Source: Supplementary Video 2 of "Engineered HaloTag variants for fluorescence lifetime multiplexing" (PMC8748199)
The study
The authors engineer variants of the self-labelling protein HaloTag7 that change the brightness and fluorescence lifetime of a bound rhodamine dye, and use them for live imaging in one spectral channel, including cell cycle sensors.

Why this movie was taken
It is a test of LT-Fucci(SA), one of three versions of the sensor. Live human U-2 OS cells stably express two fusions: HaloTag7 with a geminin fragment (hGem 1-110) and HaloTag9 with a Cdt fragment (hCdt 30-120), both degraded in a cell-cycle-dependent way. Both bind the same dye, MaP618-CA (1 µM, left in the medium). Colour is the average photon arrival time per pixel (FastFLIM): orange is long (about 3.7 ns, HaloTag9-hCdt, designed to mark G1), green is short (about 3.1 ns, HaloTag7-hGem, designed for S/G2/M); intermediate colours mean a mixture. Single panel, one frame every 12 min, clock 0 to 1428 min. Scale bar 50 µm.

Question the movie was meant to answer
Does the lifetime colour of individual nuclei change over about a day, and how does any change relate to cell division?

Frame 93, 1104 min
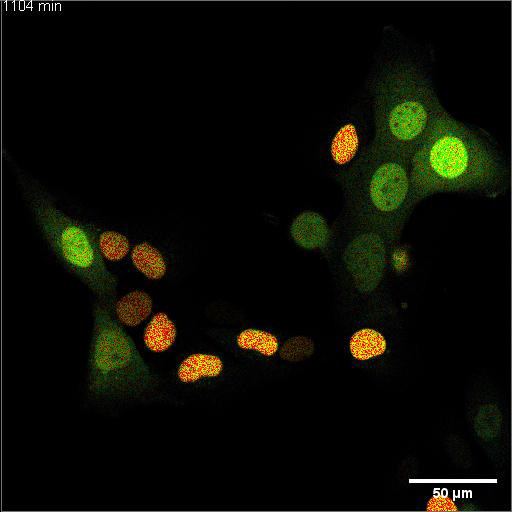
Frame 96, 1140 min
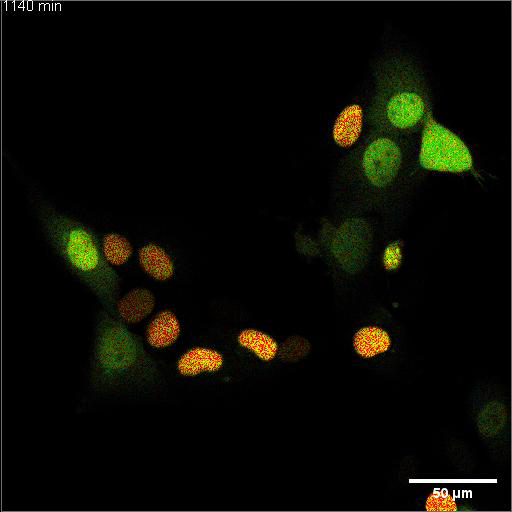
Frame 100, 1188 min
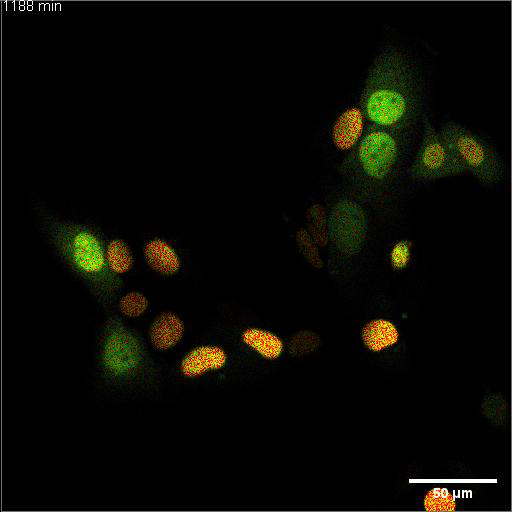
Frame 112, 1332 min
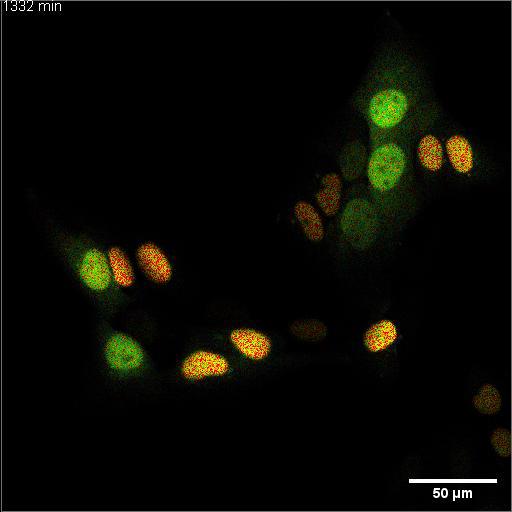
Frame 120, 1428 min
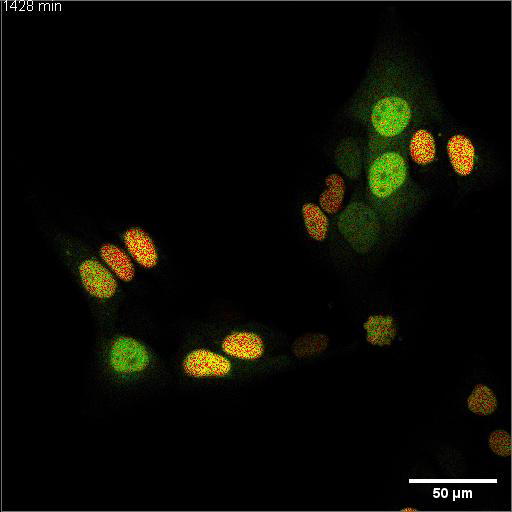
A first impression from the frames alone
Reporter resets from hGem to a mixture in a cell that does not divide. Seen: this nucleus became hGem-dominated by about 432 min and stayed so for roughly 15 h. It looks cleft near 1224 min and smoother later. By 1380-1428 min its lifetime is clearly mixed. The nucleus is intact and about as bright as before, while short-lifetime signal in its cytoplasm fades. No rounding, dispersal of reporter or daughters appears. Known: hGem normally falls through APC/C at mitotic exit, and APC/C-Cdh1 can switch on early in G2 after damage. Inference: the cell may be leaving G2 without mitosis, toward arrest or polyploidy. The two hCdt-rich sisters come to lie against it by the end, so stray light from them could contribute. That would not explain the cytoplasmic fade.

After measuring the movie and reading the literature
One undivided cell drifts back toward G1 reporters
In one cell, the marker normally held until division was slowly lost after about 16 hours while the G1 marker returned, with no visible division; four other cells in the same movie made this switch only by dividing.

This rests on one cell, and the tests that would name its mechanism (DNA content, H2B, cyclins, p21, longer filming) cannot be run on the movie.

In this sensor a cell should stay green from S phase until it divides, then turn orange only in its daughters (Fig S37C). Four of four divisions inspected in the movie did so: the cells rounded while green, the reporter spread through the whole cell for about three or more frames, and most green-equivalent signal was gone within about an hour.

The cell at the top of the left colony did not. It was green for about 15.6 h, then from about 1296 min its median hue fell from 87.6 to 53.1, against a baseline scatter of 1.8. Three of three control green nuclei and both orange sisters kept their colour, apart from a dip of about 5 units in two greens at the last frame. The first reader's observation is confirmed.

Stray light from the sisters fails: the far third of the nucleus is as orange as the near third, or more so. Brightness stayed level while colour shifted, so one reporter fell as the other rose; approximate unmixing leaves about a third of the hGem. The cytoplasm dims too, but one of three controls dims as well, so that sign is weak. Each frame from 1200 to 1380 min shows one bounded nucleus, and its size stays near 1000 pixels.

The best explanation is mitotic bypass, at 78%. The reporter switch without visible division is seen. APC/C-Cdh1, G2 rather than late S, the cause, and arrest versus re-replication are not tested, so the first reader's interpretation is only partly supported.

Evidence that limits it: a neighbouring colony's triangular nucleus stayed green about 19 h without resetting, so delay alone does not predict the event. No case appears among 32 green tracks in Video 3, but only 15 reach the end and two were green as long, so this cannot give a rate. Video 1 cannot test it. Nearby cells fade or die, and light dose is uncontrolled.

The source paper does not report it in the parts read; Fig S37C marks this very cell as a green example about 2.5 h before the reset. The phenomenon is known: stressed U2OS Fucci cells lose geminin without division, about four times more slowly than in mitosis, and a few undamaged RPE1 cells lose cyclin B1 spontaneously. What remains new is one example without deliberate stress.

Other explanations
1. Stray light from sisters, about 2%. For: they touch. Against: aimed at the true sister direction, the far third is as orange or more so (f117 65/60, f118 65/53, f120 52/49, near/far hue) and is not dimmer.
2. Missed mitosis or slippage, about 5%. For: cleft at f101-106. Against: one bounded reporter-filled nucleus in each frame f101-116; dispersal visible in 4 of 4 real divisions.
3. hCdt rises with hGem constant (ordinary late G2), about 4%. Against: brightness would rise and does not; 4 of 4 dividing cells were still green (hue about 79-97) just before and at rounding; Fig S37C draws SA short through G2/M.
4. Dying cell or changed dye environment, about 5%. For: other cells in the field shrink, fade or fragment, some very near this cell; light dose is uncontrolled. Against: no shrinkage or dispersal; a fragmenting nucleus moves the other way (hue 39 to 55). No viability marker.
5. Focus, bleaching or display, about 2%. Brightness dips at f111; 3 green and 2 orange controls keep their hue.
6. hGem loss and hCdt gain by altered synthesis or proteolysis without APC/C, about 4%. Not excluded.

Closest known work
Nearest, PMC7619399 (opened, passages): U2OS FUCCI cells degrade mVenus-geminin with no condensation or reporter leakage after cyclin E (about one third of cells) or aphidicolin (nearly 80%); half-time 254 min versus 64 min in mitosis; p53/p21, Wee1, APC/C-Cdh1. Same: cell line, reporter logic, slow loss in an intact nucleus. Differs: stress was induced there; no H2B and n = 1 here; loss here is faster (107-126 min).
PMC5007458 (opened, passages): a small percentage of undamaged cyclin B1-positive RPE1 cells always lose cyclin B1 spontaneously. Differs: cell line and reporter.
PMC12316910 (opened, passages): RPE1 FUCCI cells collapse from G2 to G1 after DNA damage, less so without Cdh1.
PMC10338338 (opened by word search without a match; abstract read): exit from S/G2 without mitogens.
Abstract only: PMC5418196, PMC3277280.
Left as new: one example in U-2 OS with no deliberate stress, read with a lifetime Fucci sensor.

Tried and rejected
Stray light, by thirds along the true sister axis (an earlier fixed-axis version). Colour drift, 3 green and 2 orange controls. Missed mitosis, frame by frame and by area. Saturation, at most 5% of core pixels clipped from f94 on. Recurrence by tracking; tracks are fragmented, so no rate is given. The idea that a long green phase leads to the reset was rejected: the triangular nucleus did not reset. The cytoplasmic fade was downgraded because 1 of 3 controls also faded. The claim that hGem loss precedes hCdt return was dropped as firm, since the early fall overlaps a brightness dip. My reading of the Video 3 flag as a swap was wrong; it is a division.

